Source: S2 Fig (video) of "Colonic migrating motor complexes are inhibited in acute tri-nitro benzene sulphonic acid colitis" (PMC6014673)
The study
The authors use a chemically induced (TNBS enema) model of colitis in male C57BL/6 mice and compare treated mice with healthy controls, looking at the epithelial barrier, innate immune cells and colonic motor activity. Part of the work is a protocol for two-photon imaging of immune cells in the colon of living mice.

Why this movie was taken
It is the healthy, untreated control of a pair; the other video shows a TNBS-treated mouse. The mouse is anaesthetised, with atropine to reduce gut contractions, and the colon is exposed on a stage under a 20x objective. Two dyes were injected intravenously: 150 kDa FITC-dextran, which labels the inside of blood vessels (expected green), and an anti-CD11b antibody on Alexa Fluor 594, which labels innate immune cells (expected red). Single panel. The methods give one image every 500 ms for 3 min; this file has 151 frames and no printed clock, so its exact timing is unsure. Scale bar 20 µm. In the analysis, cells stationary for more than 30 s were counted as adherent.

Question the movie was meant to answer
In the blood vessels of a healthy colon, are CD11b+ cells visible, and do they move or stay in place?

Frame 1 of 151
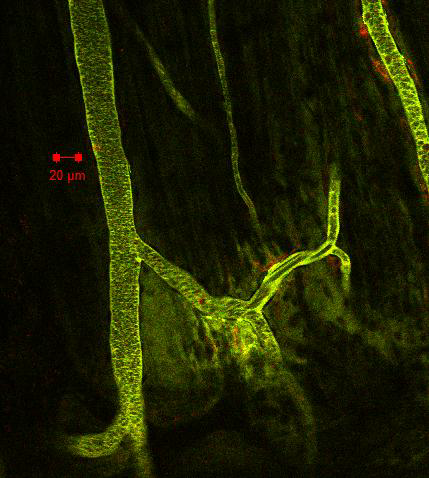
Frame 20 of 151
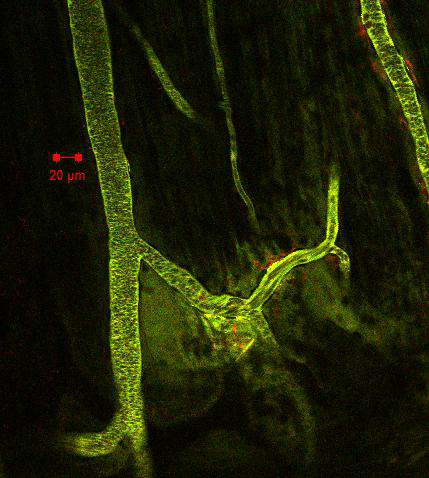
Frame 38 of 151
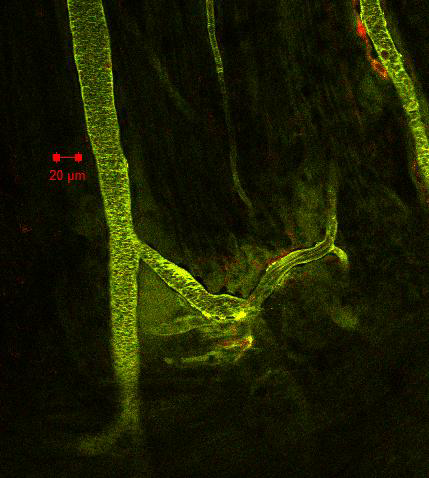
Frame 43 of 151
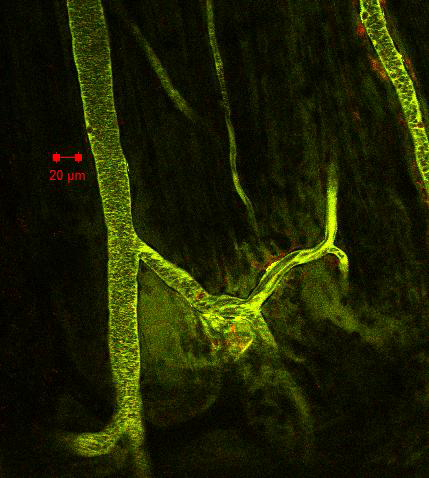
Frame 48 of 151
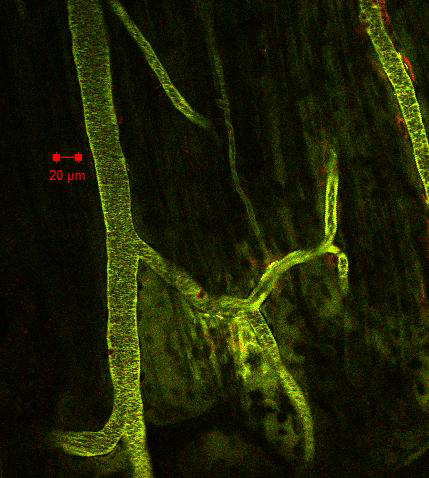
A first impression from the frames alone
An intravascular CD11b+ cell creeps slowly downstream in a healthy colon venule without flattening or crossing. Seen: one roughly round, dextran-excluding cell with CD11b signal stays near the junction all movie. It moves about 10 µm toward the trunk relative to vessel landmarks, while extravascular CD11b patches keep their places. Out-of-focus gaps at 38-40 and 139-142 interrupt the track. Known: integrin-dependent crawling is described for patrolling monocytes and neutrophils in other beds. Inference: a 'stationary >30 s' rule would label this cell adherent although it is moving, so healthy controls may mix patrolling with inflammatory arrest. The speed (about 8 or 3.5 µm/min depending on the time base) and the round shape could also fit passive dragging by flow on slowly renewed bonds.

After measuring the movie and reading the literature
One labelled blood cell creeps in colon vein
In a small vein of one healthy mouse colon, one round CD11b-labelled white blood cell stayed inside the vessel for the whole film and moved about 10 µm, first obliquely across the flow to the side wall and then along it, while unlabelled cells shot past.

What could not be tested comes first: there is no z-stack, no cell-type marker, no adhesion block and no certain frame interval, and only one such cell was tracked. No upstream step was seen, and the behaviour was not confirmed in either of the paper's two other films.

Within those limits the cell is real and it moves. One round CD11b-labelled cell, about 6 µm across, is visible in the venule just downstream of the junction throughout the healthy-control film except when focus is lost. It excludes dextran as a cell in the lumen would, and carries more red than the blood or the unlabelled cells that pass it.

The first measurement, against two vessel corners, gave 11.1 µm toward the trunk and 8.6 µm sideways. A second check showed that other persistent red spots share a 4-5 pixel residual shift, so the corrected figures are nearer 9 and 4.5 µm. Measuring directly to the local outer wall gives the same answer: the gap shrinks from 10.8 to 4.6 pixels by frames 67-86, then stays about constant. The first reader placed the cell at the outer wall from the start; it begins on the projected midline and arrives there.

Three groups of unlabelled cells cross the site toward the trunk at 11-24 pixels per frame, so the creep is downstream. In its first half the labelled cell moves at roughly 45 degrees to the local wall, then follows it. That oblique phase favours active crawling over being dragged by the blood. It is not decisive: passing cells deviate by up to 17 degrees past the bend, one step at the bend by about 50 degrees the other way, and the second half of the path would suit drag. I give crawling 0.7 and drag 0.2.

The cell stays round, and a thin dextran rim remains outside it, so no exit is seen. The corrected speed is about 8 or 3.3 µm/min depending on the frame interval. Reviews report about 9-10 µm/min for round patrolling monocytes in healthy venules elsewhere, and across-flow motion for monocytes and neutrophils alike. Only the place is new.

The paper counts stationary cells, about three per 3 min in healthy mice, and reads them as migrating to and from tissue. At 1.2 s per frame this cell could pass as stationary; at 0.5 s perhaps not. One cell cannot say how often a control count includes surveillance.

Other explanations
1. Passive drag on slowly renewed bonds (0.2). For: net downstream drift, round shape, no upstream step, and the second half runs along the flow. Passing cells are not perfectly axial either: past the bend they go from 10 degrees toward the inner wall to 17 toward the outer, and one step at the bend is about 50 degrees toward the inner wall. Against: the early path is about 45 degrees to the local wall, toward the outer side, and the cell-to-wall distance halves.
2. Tissue drift, focus change or vessel roll (0.05). For: the tissue drifts about 40 px, and a 4-5 px common residual was found after registration. Against: it does not account for the whole shift; the wall-distance test is local; the change persists in frames whose focus matches the early template, correlation 0.92-0.94 at frames 119-124.
3. Slow rolling (under 0.02). Against: below 0.2 µm/s net, versus over 8 µm/s for passing cells on either time base.
4. Cell swap at a focus gap (0.03). Against: continuous position; all of the approach to the wall lies between the gaps and before the second.
5. Cell outside the endothelium (0.05). Against: dextran hole in the lumen and a rim beyond it. Without a z-stack not fully excluded.

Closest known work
Nearest: PMC8485030 (opened by passages), a review of patrolling monocytes. Same: round cells crawling inside vessels of healthy mice, about 9 µm/min in mesenteric and 10 in cremaster venules, far slower than rolling. Differs: identified monocytes, tracks of hundreds of µm; the colon wall is not among the beds listed in the passages read. What is left as new is only the place: one unidentified CD11b+ cell in a colon-wall venule.
PMC5742122 (opened by passages), review: perpendicular and upstream motion for both monocytes and crawling neutrophils; a dextran gap as the test of luminal position; anti-CD11b can alter patrolling; advises at least 60 s of stable patrolling and about 30 min of recording in venules, which this film lacks.
PMC6513871 (opened by passages): intravital imaging of healthy colon, but of tissue-resident eosinophils; intravascular patrolling shown in lung.
PMC3603207, PMC4007766 (abstracts only): neutrophil crawling in inflammation.
Searches for healthy-colon crawling gave no direct match; titles and abstracts only.

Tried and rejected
Raw sideways figure of 8.6 µm: reduced to about 5 µm after the wall and common-shift tests. Independent tracker on dextran darkness: agrees roughly to about frame 60 (2.3 px along, 6.3 sideways, against 1.9 and 4.5), then its values jump to 13 and 18 px, past the wall, so it is read as having latched onto dark tissue and gives no support afterwards. First strict-contrast tracker: only 22 frames accepted. Red-cell streak slant for flow direction: ambiguous. S3 cells C and V: trackers jumped. Red spots on the right branch: noisy with focus. Frame interval: not recoverable from the file, so two time bases are given.

